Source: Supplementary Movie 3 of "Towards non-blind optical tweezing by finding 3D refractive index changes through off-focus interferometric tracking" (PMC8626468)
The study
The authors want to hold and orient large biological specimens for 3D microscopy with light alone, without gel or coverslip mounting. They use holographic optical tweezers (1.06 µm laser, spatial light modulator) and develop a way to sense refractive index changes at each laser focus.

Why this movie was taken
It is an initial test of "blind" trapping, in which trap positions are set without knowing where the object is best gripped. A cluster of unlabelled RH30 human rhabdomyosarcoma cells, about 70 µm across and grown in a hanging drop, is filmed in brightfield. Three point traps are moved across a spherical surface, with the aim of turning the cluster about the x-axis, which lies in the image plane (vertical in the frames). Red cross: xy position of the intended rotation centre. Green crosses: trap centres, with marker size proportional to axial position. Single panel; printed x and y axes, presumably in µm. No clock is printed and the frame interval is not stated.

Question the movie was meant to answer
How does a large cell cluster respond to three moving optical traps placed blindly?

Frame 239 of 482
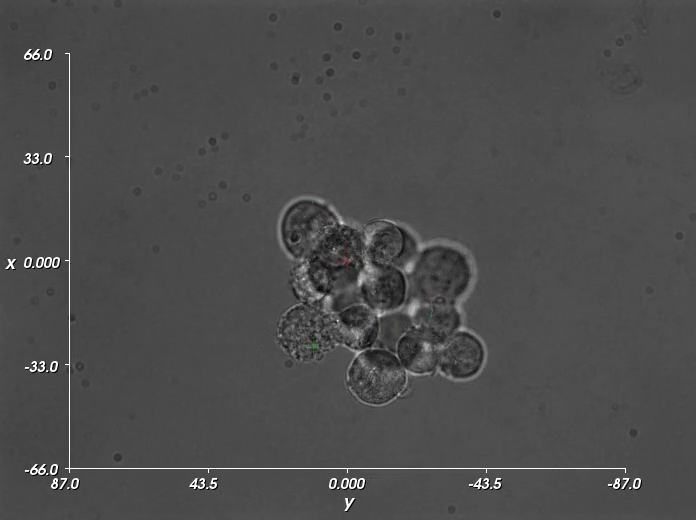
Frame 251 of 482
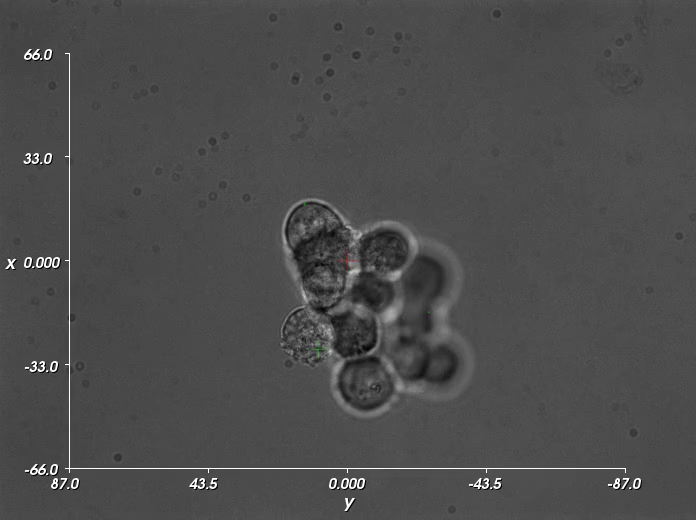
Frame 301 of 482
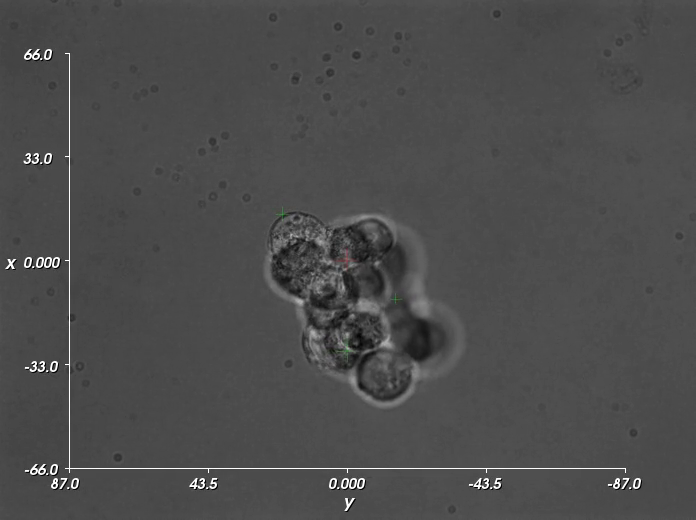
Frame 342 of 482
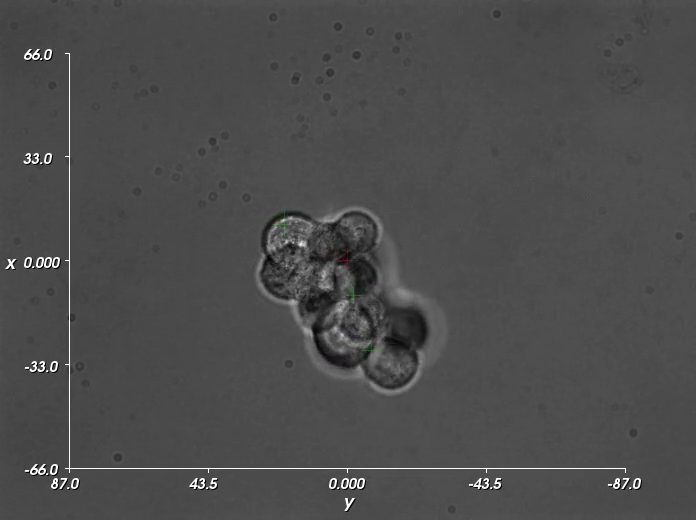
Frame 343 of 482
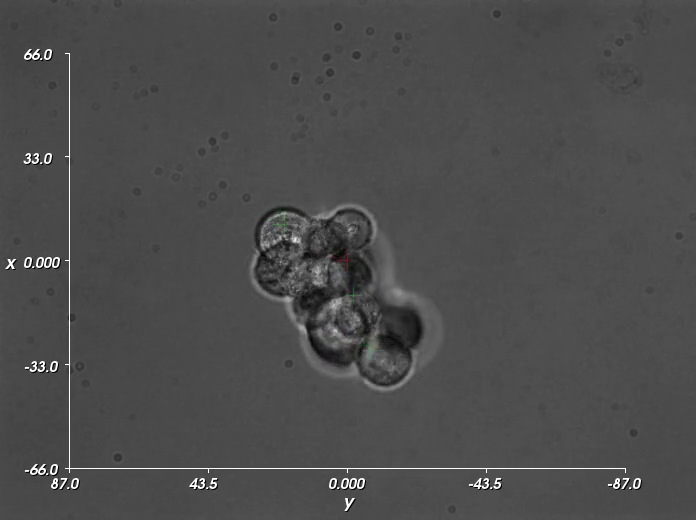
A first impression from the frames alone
Depth rotation jumps, dwells for about 90 frames, then jumps again while the foci keep moving. Seen: far-flank cells are sharp at 234, dark with halos at 239 and heavily blurred by 248. The same three-column layout (sharp flank, middle column, deeply blurred flank) then persists with only slow change to about 342. By 358 to 372 the flanks have exchanged focus. If the foci make one uniform circuit in 482 frames, the dwell spans roughly 70 degrees of drive, and the 234 to 248 tip happens within about 10 degrees. Established: elongated or flattened particles in optical traps can have preferred orientations. Inference: this loose, non-spherical aggregate may have a few stable orientations and snap between them, locked to the drive on average but stick-slip in detail. The notes record each lurch and a slow turn but not this long dwell.

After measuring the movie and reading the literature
Light-held cell cluster turns in uneven lurches
In one turn of one clump of cancer cells driven by three steadily moving laser traps, the clump tips about 40 degrees in roughly four seconds and then keeps turning at about half the trap speed rather than stopping, which fits the foci slipping over the clump, as the authors themselves say they do.

What cannot be tested comes first. The movie holds one turn of one clump in one direction, with no force readout, so preferred orientations, the heart of the first reader's idea, can be neither shown nor excluded. After frame 310 too few cells could be followed for a reliable angle.

The clump is driven by three foci whose crosses trace closed ellipses at constant rate, one turn per about 476 frames, printed as 140 s in Fig. 1b. Drive and background are steady, so unevenness belongs to the clump.

The first jump holds. Between frames 234 and 248 far-flank cells and the top cell change focus in opposite senses. A rigid-body fit to nine hand-tracked cells puts the tip at about 42 degrees (30-50) while the traps advanced 10.6. During it the far-flank trap moves from 25 to 40 px from its nearest tracked cell and then keeps that new distance, whereas the trap on the granular cell stays put. This is one event of ten bursts; the others were not tested for trap slip.

The 'dwell' is a slowing, not a stop. From 248 to 310 the body turned 28 degrees (25-31) against 47 of drive, and none of nine leave-one-out fits changes that. The line between the granular cell and the far cell gives 34 degrees, with limits of 28-59, wide enough to reach the drive rate. The stretch is calmest by raw image change but ordinary by flow, and blur makes its stills look alike.

The second jump, near 342-346, is real but is not mainly the flanks exchanging focus. The clump shifts about 20 px, and three of three cells checked change focus in the same sense, indicating movement along the optical axis.

The simplest account is slip and catch-up: one focus re-seats, the clump runs ahead, and the drive then overtakes it. The re-seating is seen in lateral position; cause and depth are inferred. The clump resembles its start after one circuit. Movies 1 and 2, of small cells, show no comparable bursts; Movie 5 has jumps of unchecked origin.

The authors already say this in outline: 'Unstable rotation', the Fig. 2c schematic of traps going unstable on rotation, 'often slip off', and foci that 'slip repetitively relative to the object (see also SM video 3)'. Limited equilibrium orientations of non-spherical trapped particles are established too. What is added is a measurement of one stated behaviour, so interest is low.

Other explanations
(1) A few intrinsic stable orientations, the first reader's idea. For: non-spherical cluster, slow phase between bursts. Against: orientation keeps advancing in 19 of 19 fits, and one turn in one direction offers no repeat. Not excluded; about 10%. (2) True arrest for about 90 frames: against; about 5% for 248-310, untested for 310-342. (3) Stage or focus drift, splice or uneven drive: against, uniform trap phase and a fixed, equally sharp background; under 5%. (4) Cells rolling or the clump deforming: the first fit had 2.3 px residual, so mostly rigid; local rolling of cell A is possible and would bias the A-F estimate. (5) Blur makes stills look alike and exaggerates the dwell: likely part of the impression, about 60%.

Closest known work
Nearest: PMC8626468 (source, opened): same movie, states repetitive slipping and frustrated trapping; what is left is only the measurement of one slip and the slow turning after it. PMC5458125 (opened by passages): notes that non-spherical particles align along limited equilibrium orientations in a Gaussian trap and can move unstably; differs in method (shaped light mould). PMC7612066 (opened by passages): two holographic beams pitch a 3 um birefringent sphere and avoid free spinning; no slip-and-lag trace in the passages read. PMC4753417 (abstract only): synchronous to asynchronous breakdown of a magnetically driven microparticle.

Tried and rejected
A fit including frames 320-342 gave a spurious turn of about 60 deg between 330 and 340 and a useless bootstrap (248-340: 106 +/- 17 deg) because few, nearly coplanar cells remained trackable; replaced by a fit to 200-310. The same first fit gave 26 deg (intended axis) to 36 deg (total) from 248 to 330, in line with slow turning but not relied on. Optical flow was not used as an angle because defocus contaminates it; in-plane flow rotation mixes with out-of-plane shear. Marker size was not used for trap depth because small markers are lost to colour compression. Self-similarity favours a dwell but is biased by blur. Tests needed but not possible: more than one turn, reversed drive, force readout.

